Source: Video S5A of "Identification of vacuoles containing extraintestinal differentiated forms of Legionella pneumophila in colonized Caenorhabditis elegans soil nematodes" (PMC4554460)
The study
The authors feed the bacterium Legionella pneumophila to the soil nematode Caenorhabditis elegans and use live DIC imaging, fluorescence and electron microscopy to ask where in the worm the bacteria go and what form they take.

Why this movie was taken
It belongs to a set made to test the identity of structures seen by DIC, using GFP-tagged bacteria. The worm is a glo-3(kx94) adult (reduced gut autofluorescence), fed Lp02 PmagA::gfp, in which GFP replaces magA, a gene upregulated late in the bacterial developmental cycle. The caption says 8 days after infection; the related figure legend says 6. The worm is anaesthetised with levamisole. The caption places the view in gonadal tissue. This file appears to be the single greyscale DIC panel; green and merge are separate parts, so GFP is not visible here. 30 frames; frame interval not stated. Scale bar 2 µm (lower left).

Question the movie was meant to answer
What is present in the gonadal tissue of a worm fed these bacteria, and does anything there move or change during the clip?

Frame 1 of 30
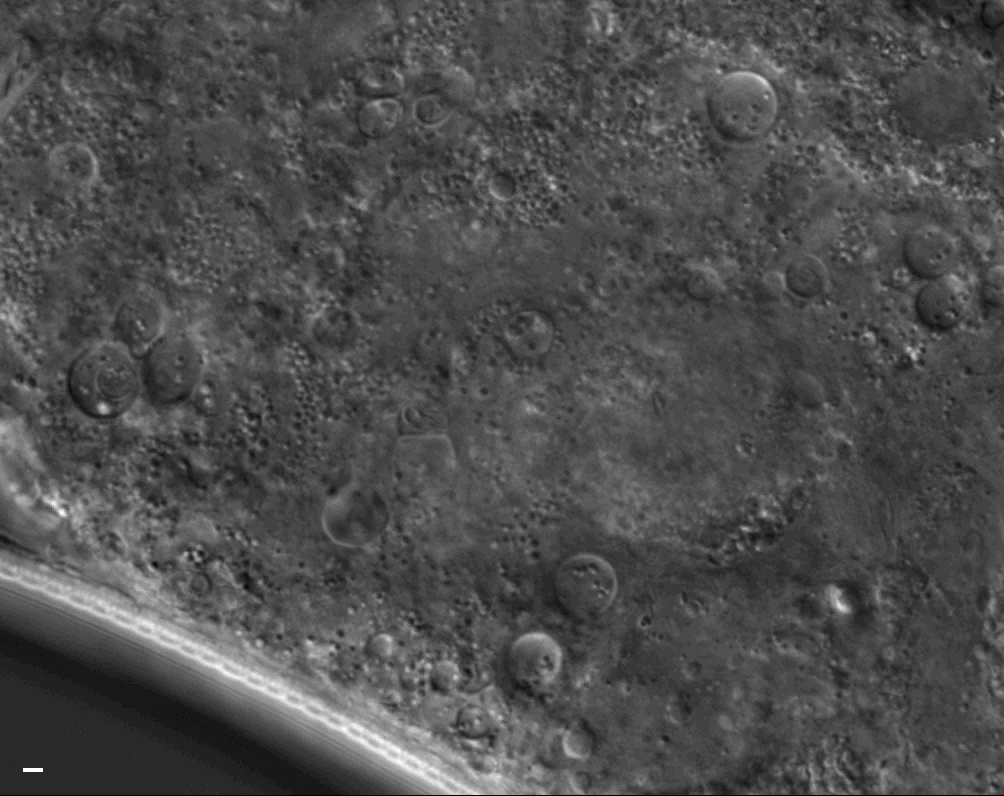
The gonad of an adult *C. elegans* normally carries germ nuclei around a shared cytoplasm, then enlarges them into a row of oocytes that take up yolk secreted by the intestine, all enclosed by thin sheath cells. *Legionella* enters by mouth and should meet the gut first, so bacteria here would have had to leave the lumen. In amoebae and macrophages, *Legionella* remodels its phagosome into a replication vacuole and later turns into a transmissive form; PmagA::gfp reports that late stage, but DIC shows only refractive-index differences, so it cannot show which bodies carry bacteria.

Beneath the ridged cuticle, the tissue is crowded with granules of about 1 µm or less, probably yolk or lipid, and I see no orderly oocyte row. Among them lie sharply bounded round bodies, roughly 3–7 µm across, some clustered. Many hold small inclusions, and one near the body wall encloses a second, ringed compartment. They could be bacteria-containing vacuoles, but nuclei, dying germ cells or host storage vacuoles remain possible. Levamisole paralyses the body-wall muscle by holding acetylcholine receptors open, so inclusions that shift inside a stationary vacuole would point to a fluid interior, by diffusion or self-propulsion. One frame cannot show that.

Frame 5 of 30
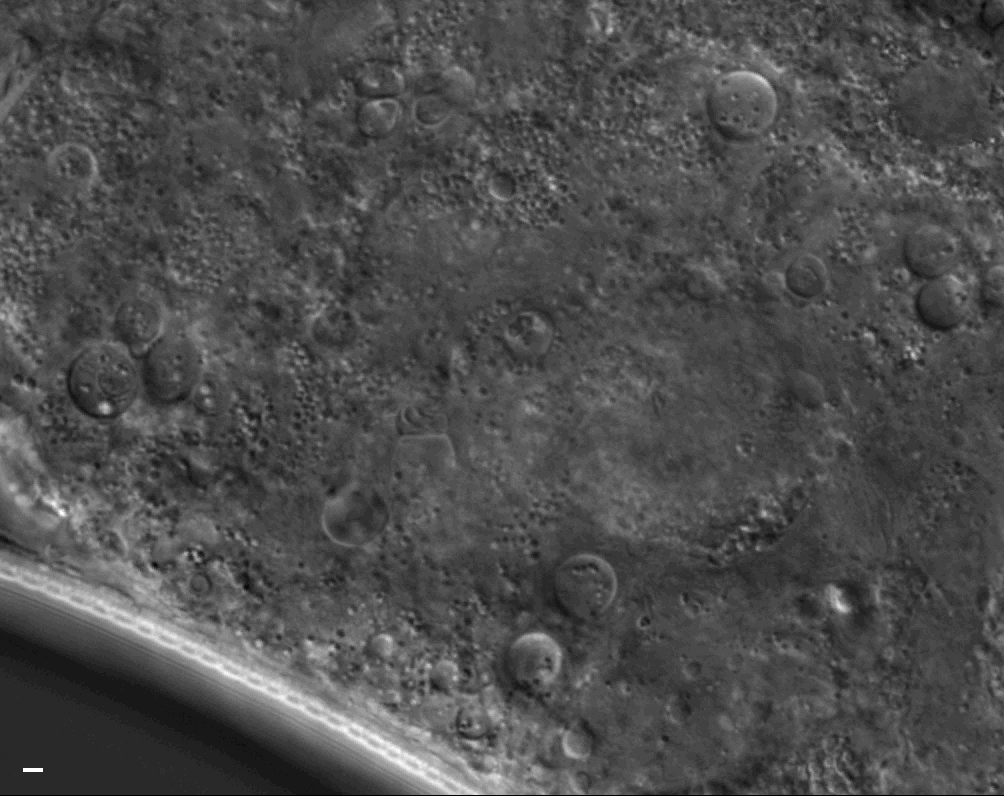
The round bodies behave like fluid-filled vacuoles: their boundaries stay put while the particles inside rearrange. In the large vacuole farthest from the body wall, the small inclusions have changed position, and in one of the paired vacuoles the dark inclusions seen earlier have mostly left view. Neighbouring granules and the cuticle stay sharp and in place, so these inclusions probably moved in depth out of the thin DIC focal plane. Worm movement or focus drift would have shifted everything together.

Such mixing makes intact nuclei less likely, since a nucleolus and chromatin would not normally scatter this way. The interiors are not all equally free: the bright inclusion at the edge of the vacuole near the body wall stays put, perhaps attached to the membrane, although its ringed neighbour changes appearance. I see no shared direction, which fits Brownian motion, but bacterial swimming is not excluded, and moving particles could also be host debris.

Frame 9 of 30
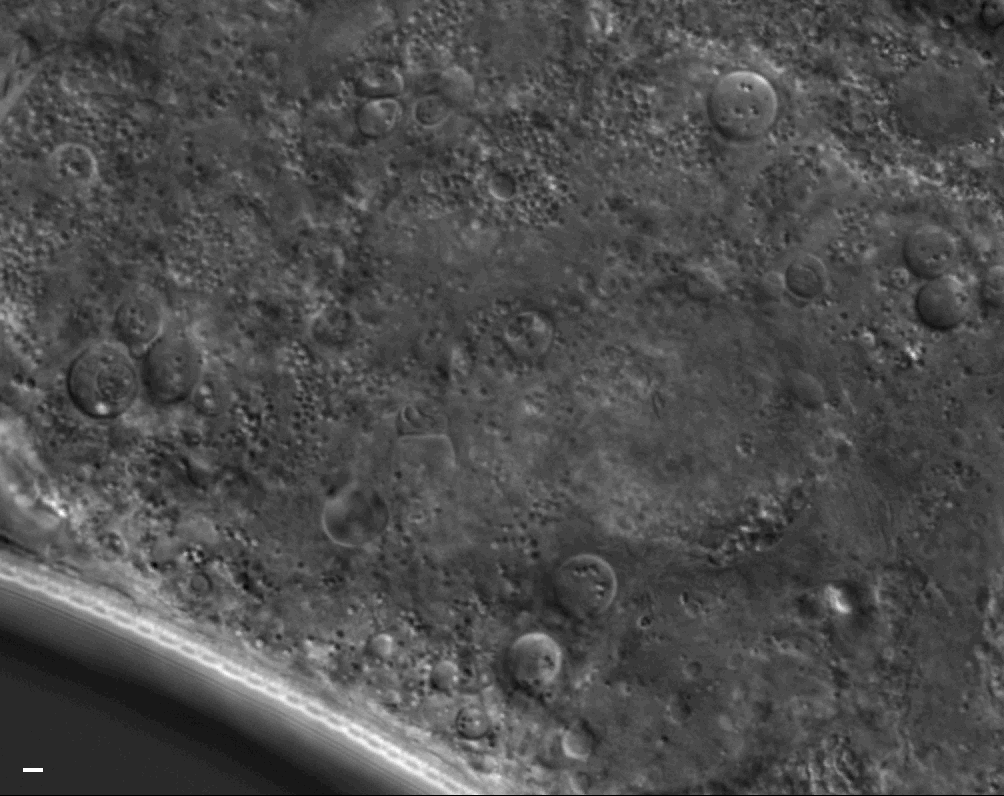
The vacuoles keep stirring internally without growing, fusing or travelling. In the large vacuole farthest from the body wall, about half a dozen specks of roughly half a micrometre stay in view but change arrangement at every frame, and draw into two small groups by frame 9. In the lower member of the nearby pair, dark specks return at frames 7 and 8 and are gone again at 9. Outlines hold still, and most of the similarly small granules packed outside stay locked in place. That contrast suggests a watery lumen enclosed by a membrane within more crowded tissue.

The tissue outside is not uniformly locked, however. Between the large vacuole and the pair, a patch of granules about 10 µm across with no sharp outline slowly rearranges. It may be a softer pocket of cytoplasm or a thin-walled compartment.

The ringed compartment keeps its position inside its host vacuole while the specks over it change arrangement. It is probably a nested vesicle with a fluid interior of its own, although specks passing above or below it would look similar. The bright inclusion beside it still has not moved, which supports attachment or wedging at the membrane.

No speck follows a sustained path, so Brownian motion remains the simplest account. With the frame interval unknown, swimming is not excluded, and movement alone does not identify the specks as *Legionella*.

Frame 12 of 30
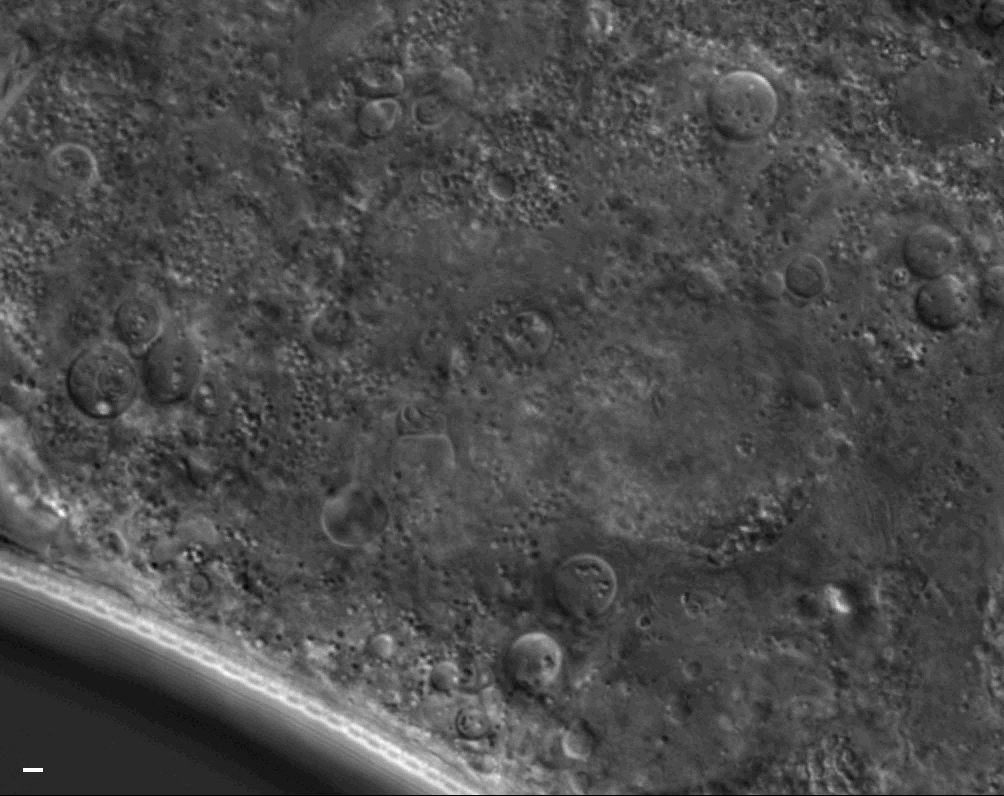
The vacuoles continue to mix internally, and the return of inclusions in the pair far from the body wall shows that their earlier disappearance need not mean loss. The lower member of that pair, nearly smooth at frames 9 and 10, shows dark specks again at 11 and 12, most simply because particles drifted back into the focal plane. The ring-like vacuole on the opposite side of the tissue stays crowded with small particles that reshuffle at each frame. Each vacuole changes independently, so no coordinated host movement is driving them.

The vacuoles are not equivalent. In the two large vacuoles nearer the body wall, the inclusions remain toward one side. In the inner of the two, a row of three stays in register along the rim while a few neighbours jostle beside it, so some particles are probably stuck to the membrane while others are free. The balloon-shaped body with a narrow neck keeps its smooth contents and outline, so it may be a different kind of compartment. None visibly releases its contents, and DIC still cannot separate bacteria from host debris.

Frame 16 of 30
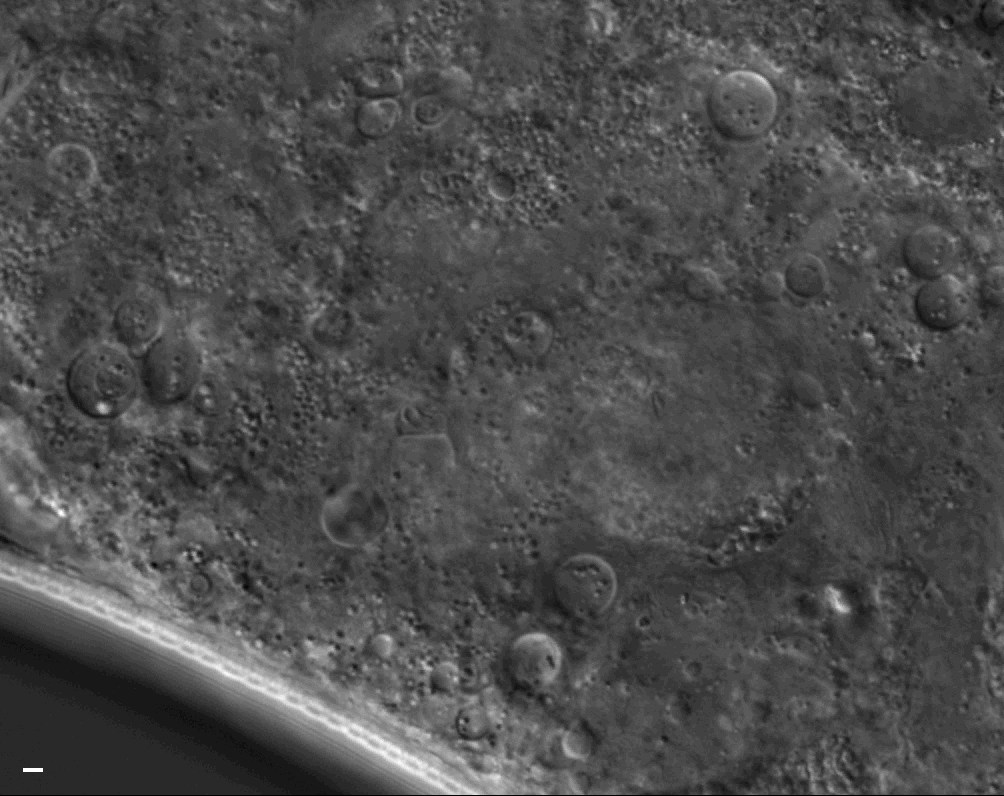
The vacuoles keep mixing internally without bursting, fusing or changing size. The ring-like vacuole still holds small particles in new arrangements, and the lower member of the pair far from the body wall shows specks at frame 13, few at 14 and 15, and three again at 16. Specks in the large vacuole farthest from the body wall and over the nested ring are also rearranged, while the bright inclusion beside the ring remains fixed.

The two large vacuoles nearer the body wall still hold their inclusions on the same side. In the one closest to the cuticle these close up into an elongated clump but do not disperse, which favours particles that adhere or are confined over free diffusion everywhere. In its neighbour the row along the rim has not shifted.

Focus is close to constant: the balloon's neck and outline and the surrounding granules keep their contrast across these frames. A shift of the focal plane therefore cannot explain specks that come and go within single vacuoles or move sideways, and the fluid-lumen reading stands. Whether any specks are *Legionella* remains unresolved.

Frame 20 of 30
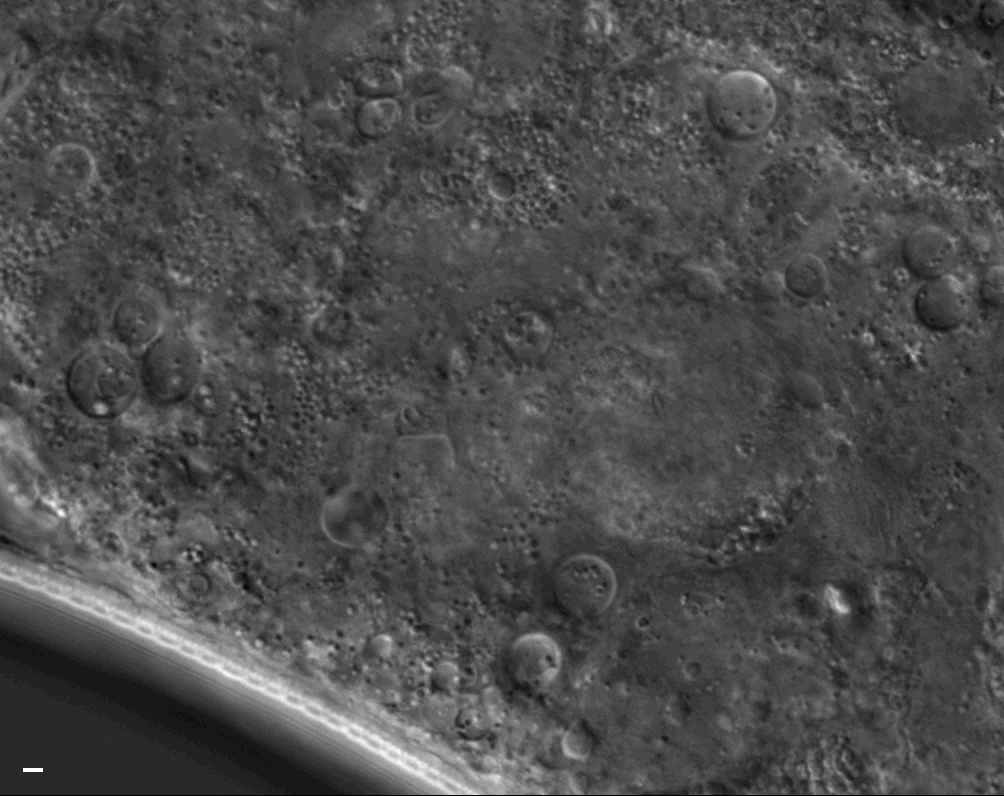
The particles are still jostling inside intact vacuoles, and those near the cuticle look confined more than glued together. In the vacuole closest to the cuticle, one dark particle keeps its place while its companions swing around it: the clump opens into separate particles by frame 19 and draws out along the wall again by 20. This suggests weak, reversible contact with an anchored particle or with the membrane. In the next vacuole inward, the row at the rim stays put while the small group beside it reshuffles.

The upper member of the pair far from the body wall shows a similar restraint: its few particles part at frame 18 and line up again as a short chain by 20, always near the same side. Mixing is freer elsewhere. In the vacuole farthest from the body wall, the specks now lie mostly in one half, and the lower member of the pair is nearly smooth at frame 18 before small specks return at its edge by 20. Beside the nested ring, the bright inclusion remains fixed while smaller specks rearrange.

One caution on my earlier motility argument: specks rearrange too much between neighbouring frames for me to follow individuals reliably, so the lack of visible paths is weak evidence against swimming. Brownian motion is still sufficient, and no vacuole has ruptured or fused.

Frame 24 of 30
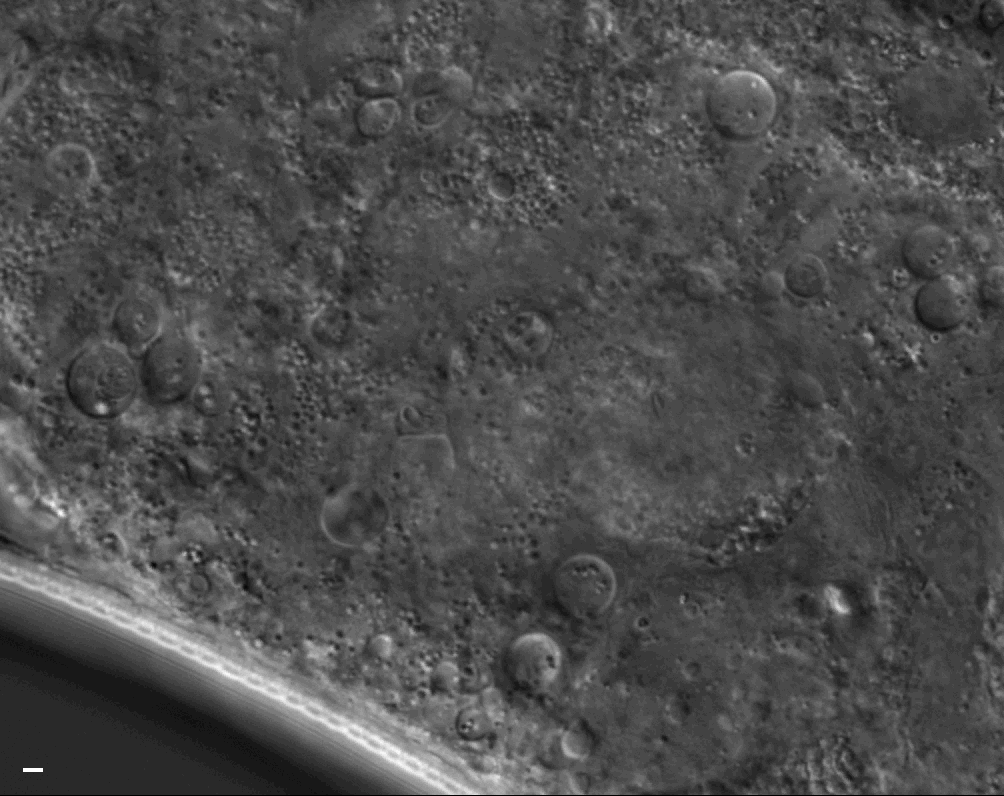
The nested vesicle now looks more like a separate fluid compartment inside its host vacuole. Fine particles crowd within the ring and keep rearranging, while a few specks lie in the outer lumen and the bright inclusion stays fixed at the edge. Particles lying above or below the ring could still contribute.

Mixing continues elsewhere: the vacuole farthest from the body wall shows only a few sharp specks, and the lower member of the nearby pair is almost smooth. With both outlines intact, these particles have probably moved out of focus and not been released. The upper member keeps its short chain of particles near one side, bending and regrouping.

Near the cuticle, the free particles reshuffle but keep to their side, and the neighbouring vacuole's rim row is still in place. Gravity cannot easily account for this, because on an ordinary microscope stage it acts along the viewing axis; weak adhesion or an unseen internal barrier better explains sideways confinement. None of this distinguishes bacteria from host debris.

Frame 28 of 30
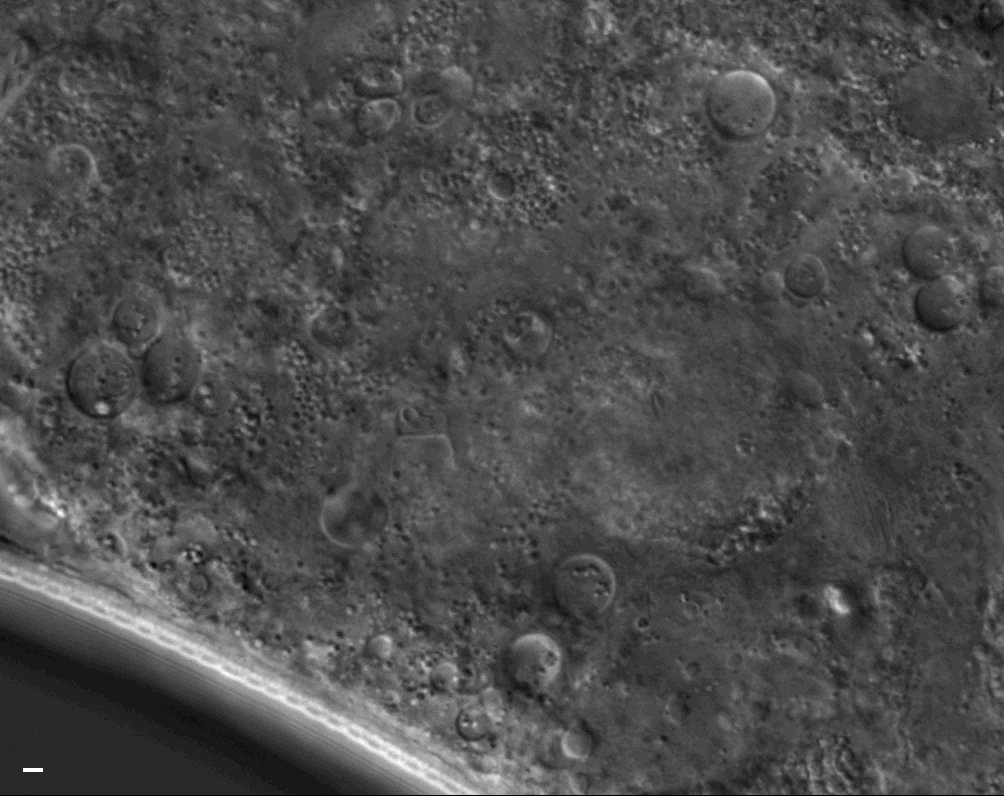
The vacuoles continue to stir internally within steady membranes, and none grows, bursts or fuses. In the vacuole farthest from the body wall, sharp specks dwindle to one or two in an otherwise nearly smooth interior, while the lower member of the nearby pair regains faint specks. The smooth balloon's outline has softened very slightly, so a slow focus drift may contribute to the fading, but it would not bring specks back in the neighbouring vacuole. Specks still reshuffle within the nested ring beside the fixed bright inclusion, and near the cuticle the free particles rearrange on their usual side while the neighbouring rim row holds.

Thermal motion is enough for this: a half-micrometre particle in water would need roughly ten to thirty seconds to diffuse across one of the larger vacuoles, but under a second to move a micrometre, enough for these local reshuffles. Crowding probably cages most of the similar granules outside.

The specks' shape deserves caution too. *Legionella* is usually a rod 1–2 µm or more in length, so tumbling cells should sometimes appear elongated, yet most specks look round. The late, transmissive forms are short, stubby rods (PMC5780407) and are motile, unlike replicating ones (PMC4273665), so short bacteria remain possible, as do end-on rods and host debris.

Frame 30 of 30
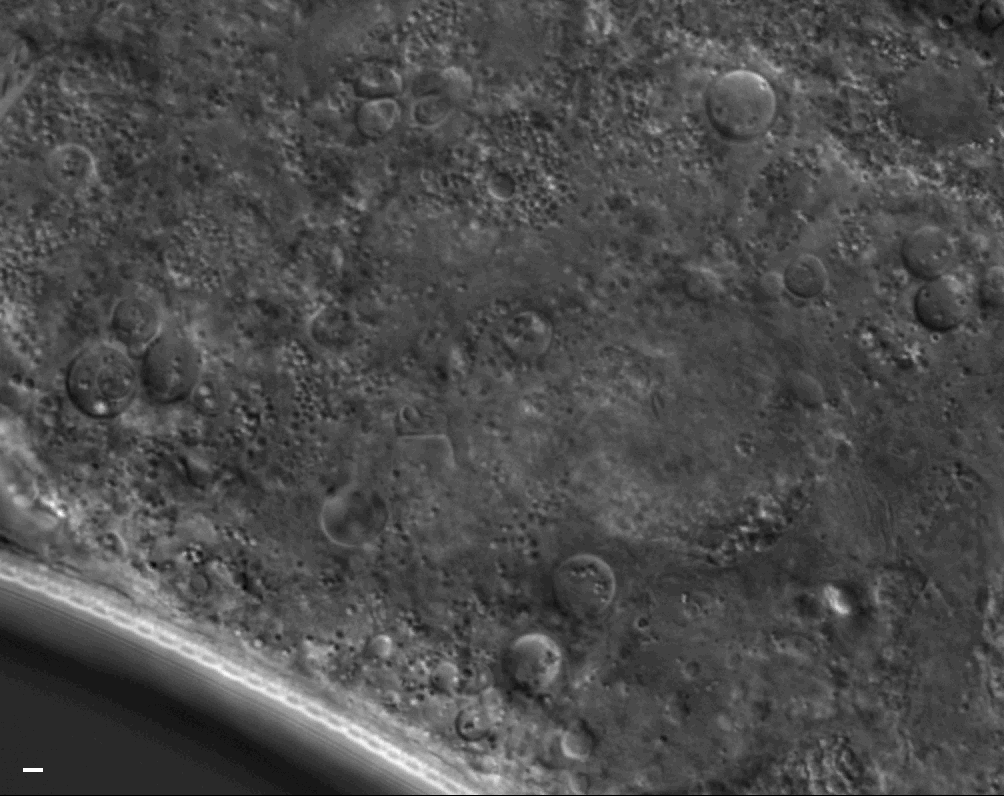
The vacuoles end the clip as they began, intact and internally mobile. Particles reappear near the edge of the large vacuole farthest from the body wall, and those inside the ring-like vacuole show more strongly again, so their fading was reversible and not loss into the tissue. The nested ring keeps its place, although specks now crowd over parts of its outline, and they rearrange within and beside it, as expected of a fluid inner compartment. Its bright neighbour stays fixed, the particles near the cuticle still keep to their side, and the row along the rim of the inner vacuole has not moved since the start.

The lower member of the pair again shows specks at its edge, while the chain in the upper member has regrouped near its usual side. Some particles are therefore free to roam a lumen while others are tethered or penned in, sometimes within the same vacuole.

The tissue therefore contains membrane-bounded, probably fluid-filled vacuoles with moving particles, some apparently restrained. This DIC view alone cannot say whether those are late-stage *Legionella* or host debris; swimming remains neither shown nor excluded.

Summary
Tissue that the caption places in the gonad holds round, probably membrane-bounded vacuoles about 3–7 µm across, set among packed granules about 1 µm or smaller. Over 30 frames (interval unknown, so no real times or speeds), the vacuoles stayed in place without clear growth, fusion or rupture, while particles inside them rearranged at almost every frame. In the large vacuole farthest from the body wall, specks regrouped throughout and sharp ones became somewhat fewer in the last eight frames. The lower member of the nearby pair lost visible specks at frames 9 and 24 but showed them at 16 and 30, so they had probably moved in depth. Worm drift was only about 0.1 µm and focus nearly constant.

The simplest model is a watery lumen in which particles diffuse, while crowding holds most granules outside; one patch of granules about 10 µm across near the large vacuole also rearranges slowly. Other particles are restrained: a row along one vacuole's rim and a bright inclusion beside a nested ring never moved, and groups near the cuticle reshuffled but kept to one side.

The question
The movie answers this partly. It clearly shows vacuoles with moving contents: compare frames 1, 9, 16, 24 and 30, where specks rearrange while outlines and most granules hold still. Paralysed body-wall muscle and focus drift cannot explain rearrangements that differ between vacuoles.

DIC cannot report PmagA::gfp, but the companion GFP clip of the same field helps. GFP overlies the short chain of particles in the upper member of the pair and shifts in step with them, which favours late-stage bacteria there. It also marks part of the rearranging patch, and granules around a smooth, motionless sphere. No GFP shows in the large vacuole farthest from the body wall, the nested-ring vacuole or those near the cuticle, although their contents move. Those particles could be debris, bacteria not expressing magA, or too dim for the display. Movement alone is therefore not a sign of GFP-positive bacteria. A broad glow lies beside the pair, over tissue with a nucleus-like dark oval, probably intestine; residual autofluorescence or spill from it is a caution. Swimming is neither shown nor excluded. The gonadal location rests on the caption, since I see no orderly oocyte row.

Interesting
1. One vacuole encloses a ringed compartment throughout, with specks rearranging over or within it, but no visible GFP. It could be an engulfed cell or vesicle, or an internal membrane. I am fairly sure of the ring, less sure that particles are inside it. Z-stacks with a membrane reporter, or serial-section electron microscopy, would test this.

2. Some particles are restrained and others free, even within one vacuole: near the cuticle a rim row is fixed while its neighbours jostle, and the GFP-marked chain in the upper pair member stays on one side. Weak adhesion or a hidden barrier could cause this. The confinement is clear; its cause is a guess. Timed, fast tracking with GFP and membrane markers would help, and killed or non-motile bacteria could test for swimming.

3. The tissue lacks recognisable oocytes, whereas the paper's uninfected young adult shows a large oocyte with its nucleus beside the spermatheca. Infection, ageing or the plane of view could explain this: gonads disintegrate with age (PMC5129915), and in older worms intestinal yolk vesicles reach 3–4 µm (PMC9649609), so host vesicles could resemble some of these bodies. I am unsure. Age-matched *glo-3* worms on ordinary food, with germline, yolk and sheath markers, would separate these.

